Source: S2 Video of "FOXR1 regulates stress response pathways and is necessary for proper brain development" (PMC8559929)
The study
The authors found a single-residue variant of FOXR1 (methionine 280 to leucine, M280L) in a person with a severe neurological disorder. They express normal or M280L human FOXR1 in cultured cells, with and without stress, and also study mice lacking Foxr1.

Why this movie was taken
It is part of the oxidative stress tests. Cells, HEK293T according to the text, were transfected with GFP-tagged human FOXR1 M280L and treated with PMA, a drug that activates NADPH oxidase and is used to raise reactive oxygen species (1 µM for 24 h in the paper's fixed-cell experiments). Green is the GFP tag, so it shows where the M280L protein is and how much is present; brightness can also differ between cells because of transfection. As a transcription factor, FOXR1 is expected in the nucleus, but no separate nuclear marker is visible. Single panel, time-lapse. Frame interval, total duration, time of PMA addition relative to the first frame and scale are not given.

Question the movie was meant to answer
Does the amount or distribution of the tagged M280L protein within cells change over time during PMA treatment, and if so how and in which cells?

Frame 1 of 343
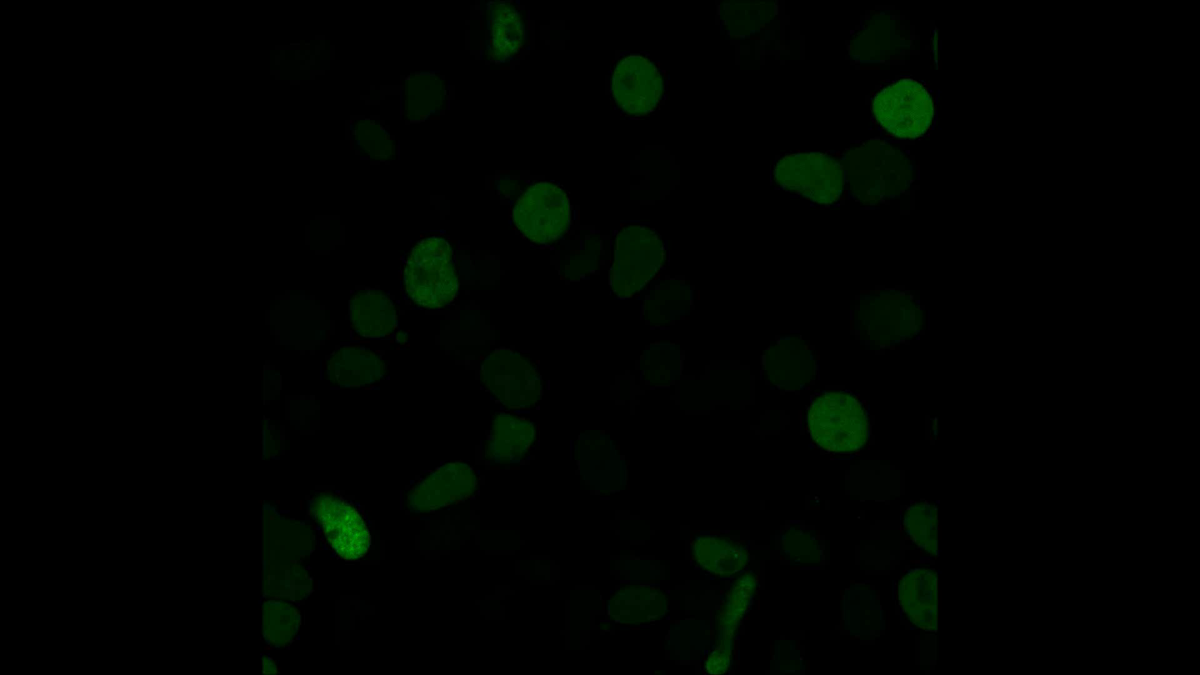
These HEK293T cells are making GFP-tagged FOXR1 M280L from a transfected plasmid, and they appear to hold nearly all of it in their nuclei. The signal fills smooth ovals with little surrounding cytoplasmic haze, and several contain round dark gaps, probably nucleoli that exclude the protein; there is no nuclear marker to confirm this. Forkhead factors are generally made in the cytoplasm, imported through nuclear pores and retained partly by binding DNA, so the tag reports the balance of synthesis, import, export and degradation. M280L evidently does not prevent nuclear accumulation.

Protein level varies widely, from barely detectable nuclei to a few very bright ones, as expected when cells take up different plasmid doses. Most nuclei are fairly even inside, but one bright nucleus is packed with fine granules, which could be chromatin-bound or clustered protein. One cell instead carries signal along a narrow, elongated body with a bulbous end, perhaps a deformed or unhealthy cell.

PMA activates protein kinase C, which drives NADPH oxidase to make superoxide, though how strongly HEK293T cells respond is uncertain. The test is whether this stress changes M280L abundance or moves it within the cell. PMA may already be present, so this frame is a reference, not necessarily an unstressed baseline.

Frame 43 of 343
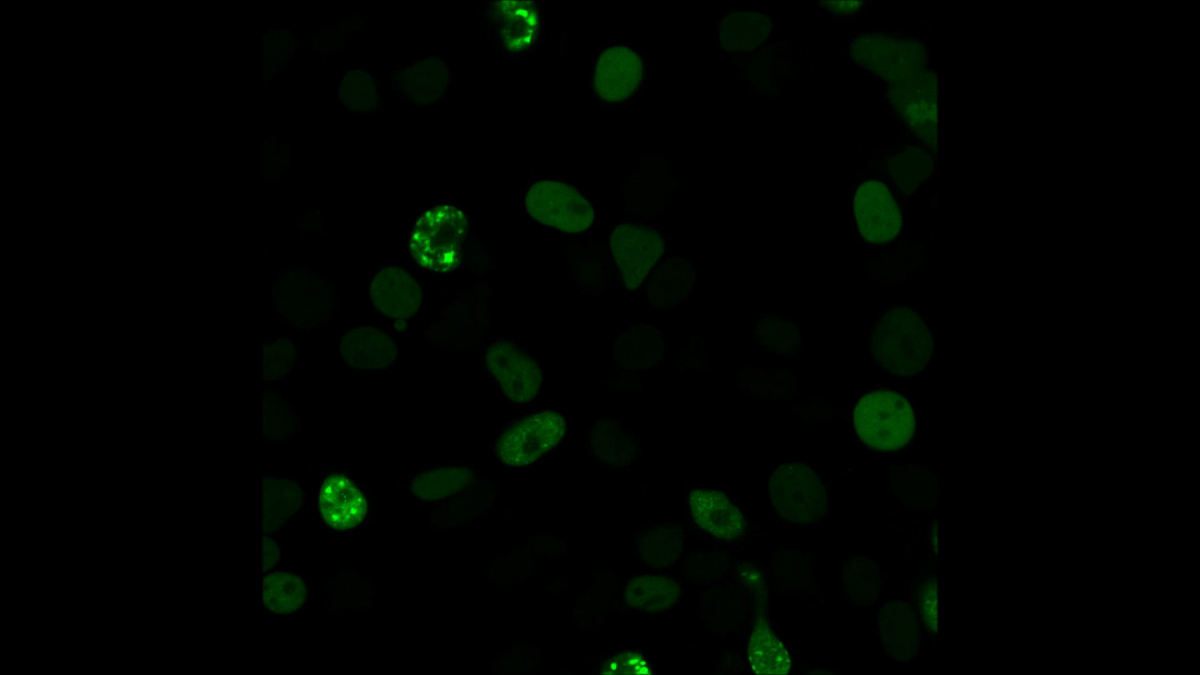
In a subset of nuclei, M280L is gathering out of its diffuse pool into foci. The notched nucleus left of centre goes from nearly even to mottled to coarse bright clumps while the space between them darkens, so protein is being redistributed. Its total signal also rises by about half, so it appears to be accumulating M280L as it clusters. The already granular nucleus at lower left rounds up as its fine grains give way to fewer, larger foci; a neighbour is only now becoming speckled. This staggered coarsening could reflect condensates or aggregates that fuse or ripen, or protein following compacting chromatin in sick cells.

Dose alone does not explain it: one of the brightest nuclei stays smooth, with clear nucleolus-like gaps, and most dim nuclei also remain even. None of the focus-forming nuclei visibly spills protein into the cytoplasm.

At the upper right, a bright nucleus turns granular, then M280L abruptly fills a broad angular cell body, with brighter threads that gather into a plate-like band. This cell is entering mitosis: the threads are probably condensed chromosomes carrying M280L, and the haze is protein released as the nuclear envelope broke down. FoxA1, another forkhead factor, also stays on mitotic chromosomes [PMC3600745]. Without an untreated control, the clustering cannot be assigned to PMA.

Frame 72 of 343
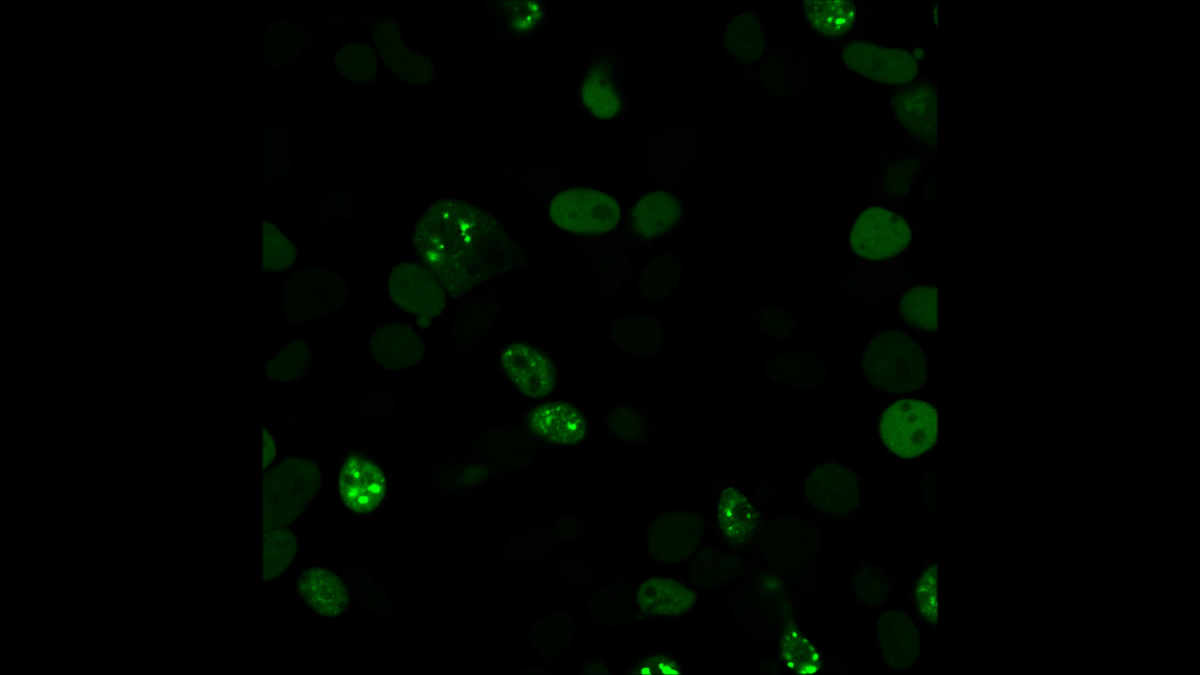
More cells are moving M280L from an even nuclear pool into foci, and in one cell nuclear containment ends. The notched nucleus keeps building fewer, larger clumps. Then, quite abruptly, M280L haze fills its angular cell body, while bright foci persist and scatter. Total signal in the cell barely changes at that step, so the soluble fraction has escaped through an opened envelope and spread into the cytoplasm, while the foci outlast the intact nucleus at least briefly. The cell neither rounds up nor shows a chromosome plate, so rupture and mitotic envelope breakdown both remain possible.

Behind it, other nuclei take the same first steps: the two-nucleolus nucleus and one at lower left turn from nearly even to speckled, and the granular neighbour shrinks as its specks coarsen. The two-nucleolus nucleus has at least doubled its signal since early in the movie, so accumulation preceded its speckling. The order from even to speckled to clumped is thus reproducible. The bright nucleus at right stays smooth, so high expression alone is not enough. PMA's role remains untested here.

The upper-right cell keeps M280L on a band that is first narrow and plate-like, then broader and more open, as metaphase chromosomes would look when seen edge-on and then tilted. It has not yet divided.

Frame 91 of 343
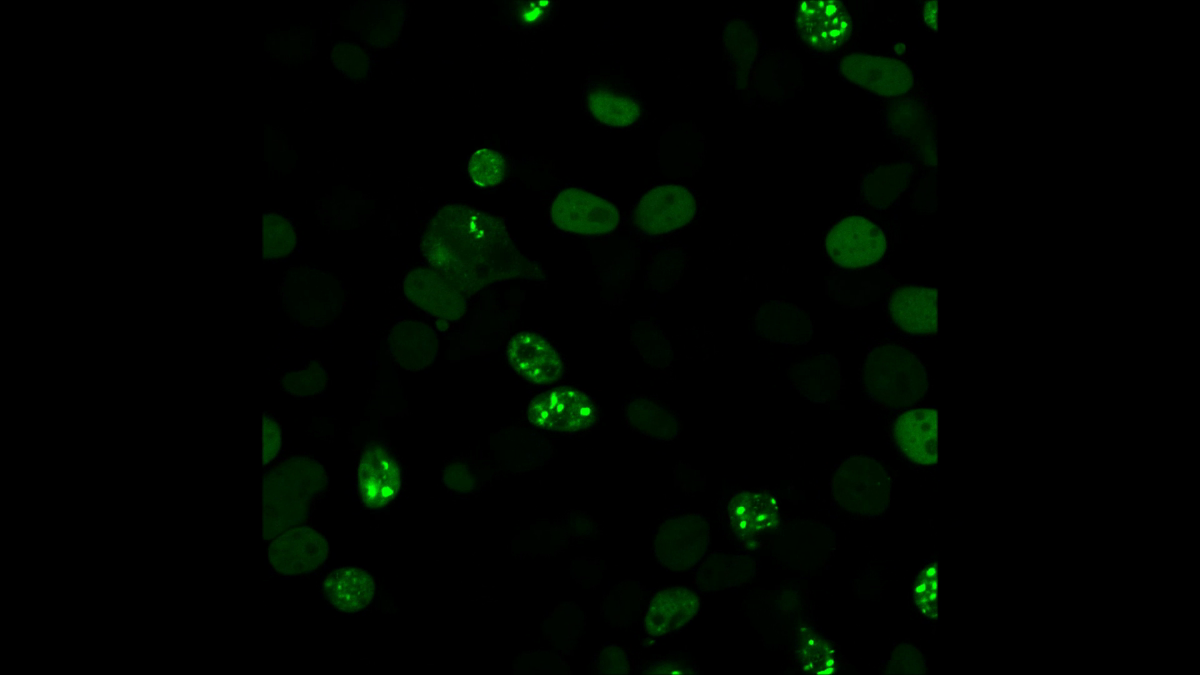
M280L keeps concentrating within the affected nuclei, as many small foci give way to fewer, larger ones. In the neighbouring pair near the centre, the two-nucleolus nucleus passes from fine specks to discrete dots around its still-dark nucleoli, while its partner gathers several thick clumps. The nucleus at the top edge ends with large, rounded foci. This fits fusion or ripening of condensates, though aggregation could look similar. The partner nucleus is larger now, not shrinking, so general nuclear collapse does not explain its clumping.

The leaked cell stays spread and retains its haze, suggesting its plasma membrane still holds, but most of its scattered foci are gone. They may have dissolved or left focus, so the foci do not clearly survive loss of the nuclear envelope. The upper-right cell now appears to divide: its chromosome band moves out of view, and by the end its body has narrowed into two connected lobes, one reaching toward the edge of the field.

A small round body with bright rim spots appears above the leaked cell and grows in outline, as a focus-bearing nucleus rising into the imaged plane would. Several bright nuclei remain smooth.

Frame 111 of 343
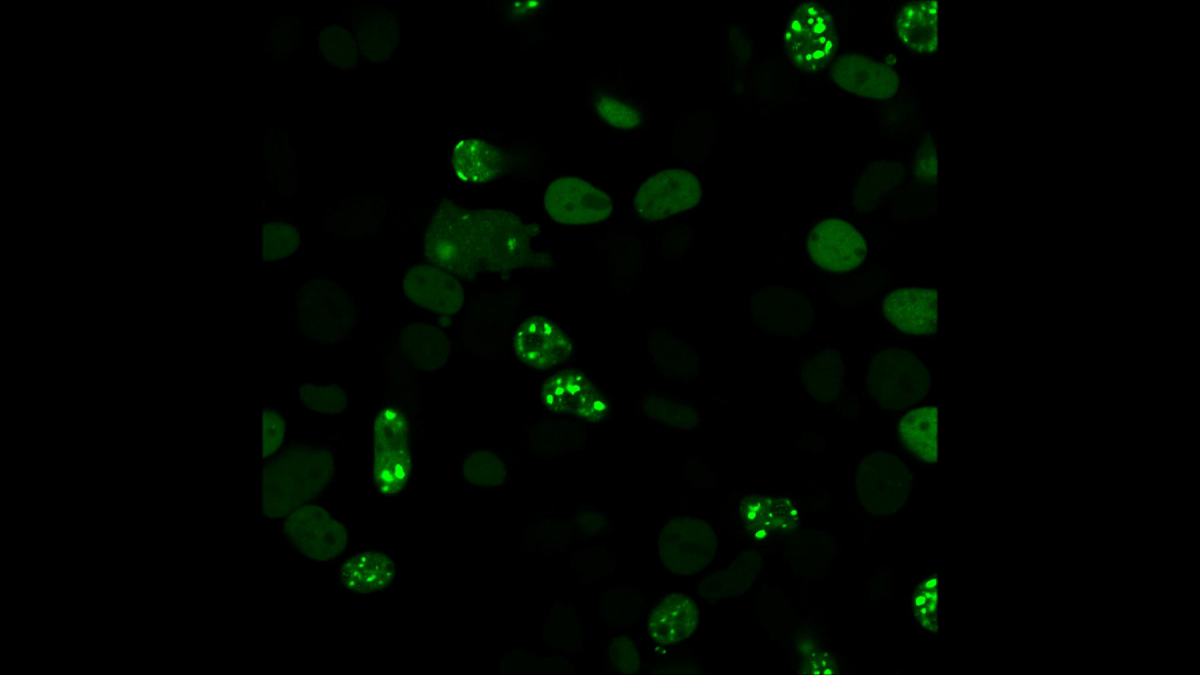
M280L stays concentrated in the foci while the nuclei around them deform. The lower-left nucleus with two big clumps stretches to a rod, quickly at first, then more slowly. Its clumps stay at one end, a new focus brightens at the other, and no haze escapes, so its envelope appears to tolerate the strain. The cell's cytoskeleton is probably pulling on it, perhaps as it moves.

Earlier-stage nuclei keep advancing: the granular neighbour's specks sharpen into dots, the two-nucleolus nucleus gathers larger clumps, and the bottom nucleus with dark gaps turns more speckled. Dim nuclei and several bright ones remain even, so the response is still cell-specific.

The upper-right cell completes its division. One daughter sinks out of focus, while the other, at the edge of the field, gains a brighter central zone, as a re-forming nucleus importing M280L would.

The leaked cell retains its haze, but late in the interval its tapered side abruptly becomes blunt and knobbly, consistent with retraction or blebbing under cortical contraction, and its brightest signal lies in two patches on opposite sides, so this too may be the start of a division. The small round body keeps enlarging into a focus-bearing nucleus.

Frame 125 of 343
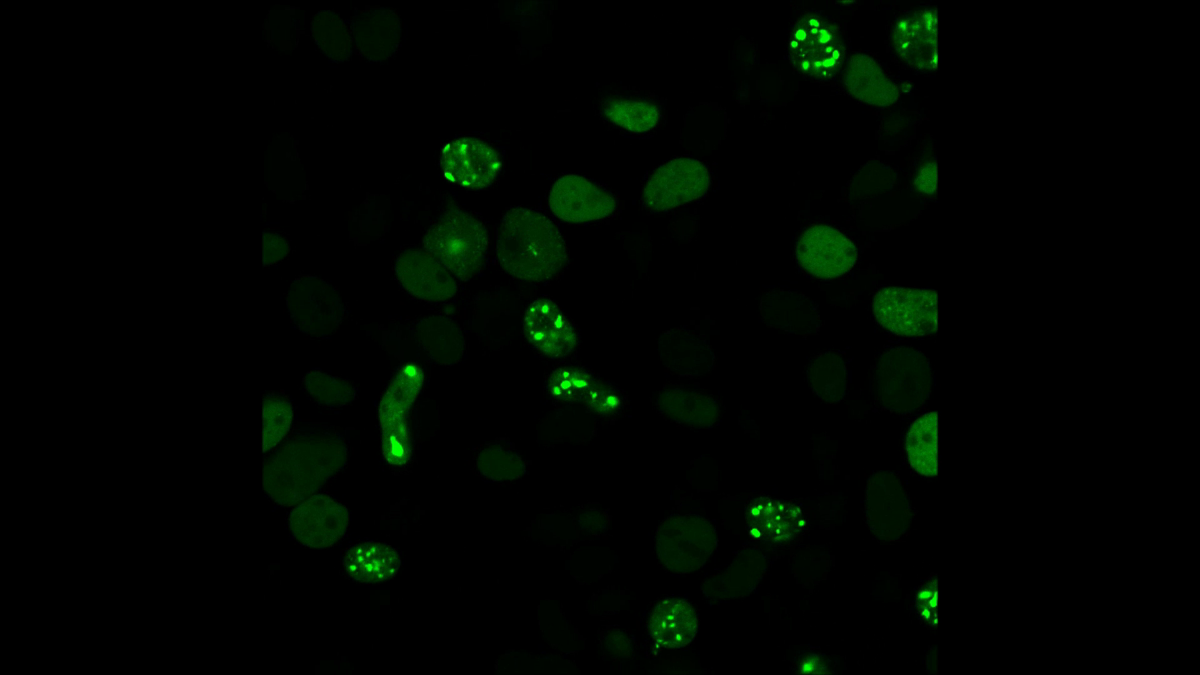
The hazy cell near the centre now appears to divide: its body narrows to a neck soon after the blebbing, then separates quickly into two bodies, each with haze and its own brighter patch. Cytokinesis after mitotic envelope breakdown would explain the escaped M280L, lost foci and blebbing, though two overlapping cells parting remains possible. The patches could be M280L on segregated chromatin or residual clusters; neither body has regained an even, filled nucleus, so nuclear import has not visibly recovered. By contrast, the visible daughter of the upper-right division already holds M280L in a bright nucleus without foci.

In the rod-shaped nucleus, the two large clumps part as the rod lengthens and bends. One draws out a tongue, while the other slips up the shaft and blurs, probably leaving the imaged plane; they have not fused. The lower nucleus of the central pair also narrows between its clumps without leaking.

M280L continues to partition in other cells: the nucleus at the right edge becomes more speckled and the bottom nucleus gains sharper dots, while several bright nuclei stay smooth.

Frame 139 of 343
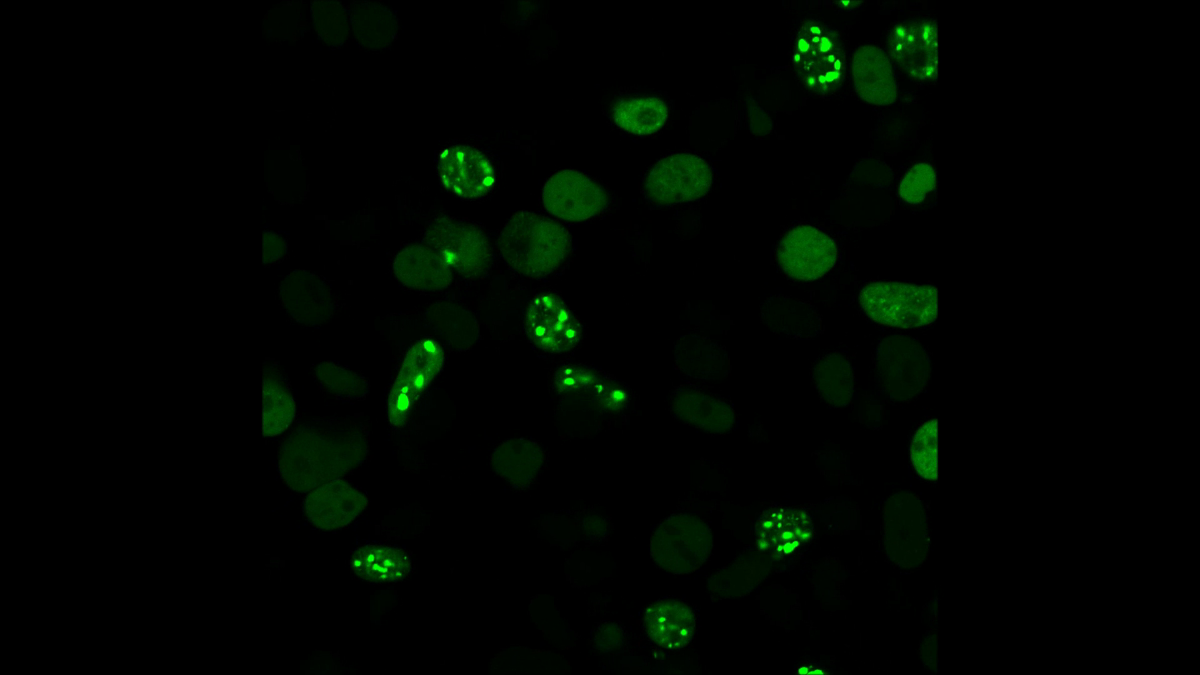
The divided cell now seems to be rebuilding nuclei. In both daughter bodies, M280L begins as speckled haze; later each gains a smoother, slightly brighter zone on one side, with a dimmer remainder. Re-formed envelopes resuming import would produce this, which strengthens mitosis over rupture. The right daughter's patch fades early, while the left's moves to the cell edge and tightens into a bright spot beside the smoother zone. That patch is therefore probably a residual cytoplasmic cluster, not segregated chromatin.

The rod-shaped nucleus straightens and shortens. The focus that had slipped up its shaft sharpens again, and the tongue on the lower clump separates into a small focus beside it, so pieces of a clump can probably detach when the nucleus is stretched.

Elsewhere M280L keeps coarsening: the granular neighbour and the nucleus near the bottom trade many dots for fewer, larger ones, while the two-nucleolus nucleus builds bigger clumps. Its narrowing partner shows fewer foci and dims, through loss or moving out of focus. Smooth bright nuclei persist.

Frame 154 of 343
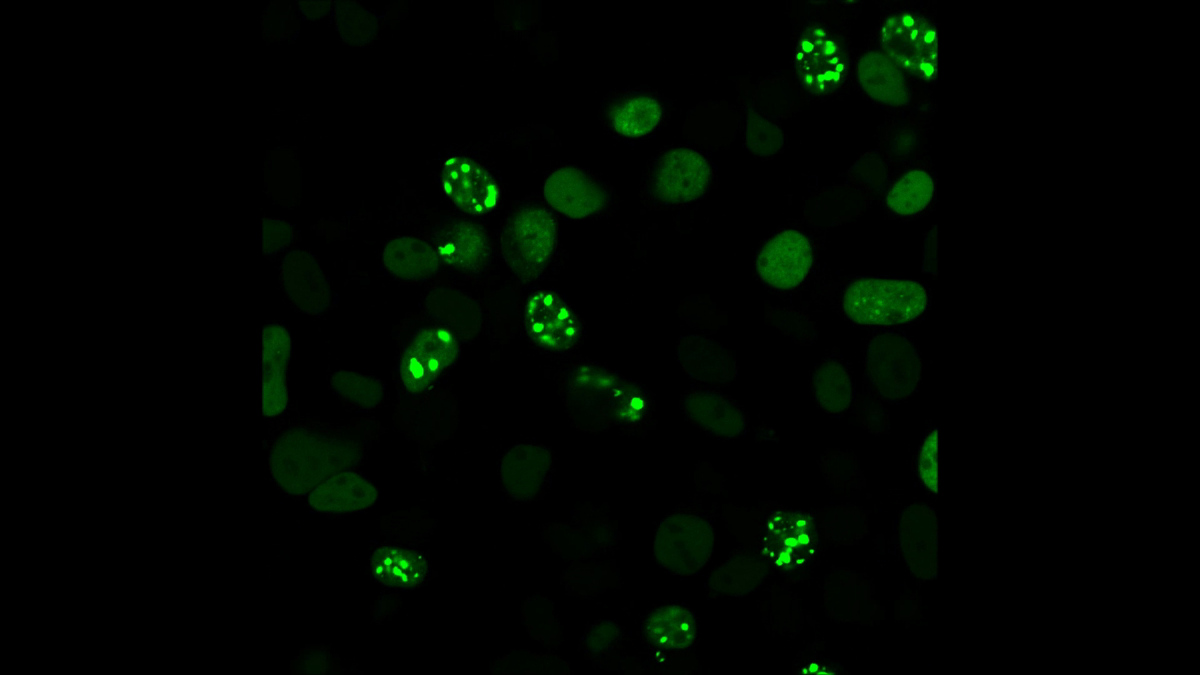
The two daughter cells keep rebuilding nuclei, and they differ in what they inherited. In the right daughter, M280L haze resolves into an oval, mildly speckled zone brighter than its surroundings, as expected when a re-formed envelope resumes import. In the left, the residual cluster grows into a bright, irregular clump at the edge of the refilling zone. It may be gathering smaller clusters, or rising into focus, so it need not reflect new protein.

The rod-shaped nucleus shortens and widens into an oval without leaking, suggesting that whatever stretched it has relaxed. As it does, a small focus joins the large lower clump and stays joined, leaving three main bodies; that favours merging, though the clump's lumpy outline argues against rapid liquid rounding.

The round nucleus above the daughters gathers clumps along one rim. In the narrowing partner, one focus dims and returns while others blur, so its earlier fading is probably partly focal drift rather than loss. Smooth bright nuclei still resist this clustering.

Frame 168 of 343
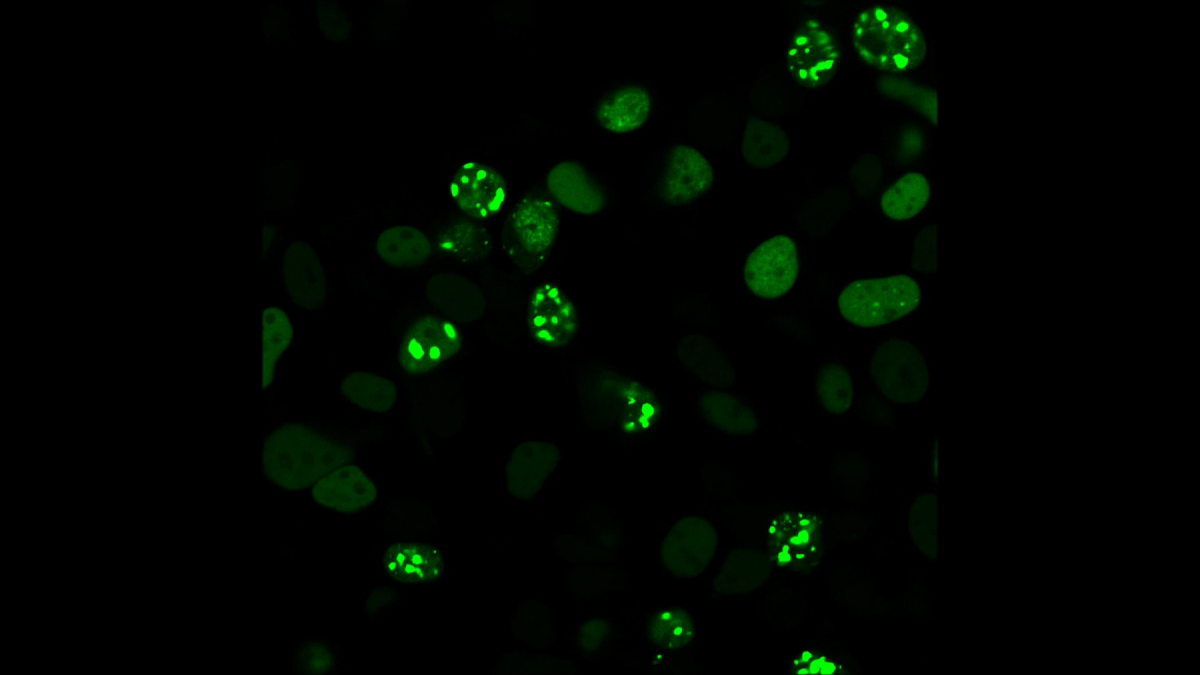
The two daughter cells keep sorting M280L into nuclear and cytoplasmic pools, and protein outside the nucleus now clusters too. In the right daughter, the mottled nuclear zone grows brighter than its surroundings, consistent with continuing import, while small dots appear in the surrounding cytoplasm, first on one side and then around the cell. So cluster formation probably does not require an intact nucleus or chromatin. The left daughter also gains peripheral dots, but its large clump looks smaller and dimmer late; it may be feeding smaller clusters or leaving focus, so no loss is shown.

In the former rod, the three bodies persist and the lower clump becomes more compact, as slow rounding after a merger would produce. The speckled nucleus at the right edge loses many fine specks while its outline stays sharp, so early clustering may be reversible, though focal drift could contribute.

At the upper right, a smooth nucleus stretches quickly beside a shifting clump-bearing neighbour without leaking or forming foci, so deformation alone does not trigger clustering.

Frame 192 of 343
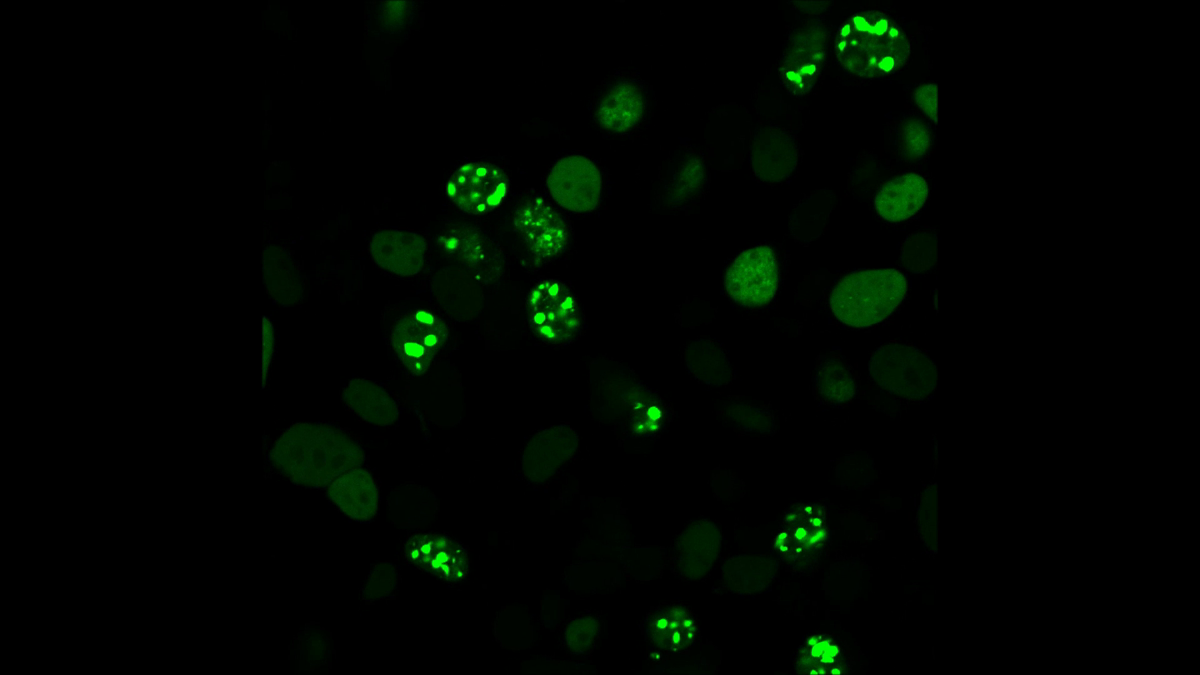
The daughters now repeat the clustering seen in other cells. In the right daughter, M280L goes from a finely mottled zone to uneven bright patches and then discrete dots with darker gaps between them, so rebuilding after division did not reset the tendency to cluster. Most dots lie within the presumed nucleus, with a few outside. The left daughter also gains dots, and its large clump persists.

At the upper right, separate foci along one rim of the large nucleus join into a continuous irregular body and stay joined. That favours merging with slow relaxation, as in viscous condensates or sticky aggregates. The former rod turns and develops a tapered tip, where a small new focus appears while the three main bodies persist.

The right-edge nucleus loses still more specks yet keeps a sharp outline and its diffuse M280L, strengthening the case that early clustering is reversible, though a different optical slice remains possible. Several bright nuclei stay largely smooth.

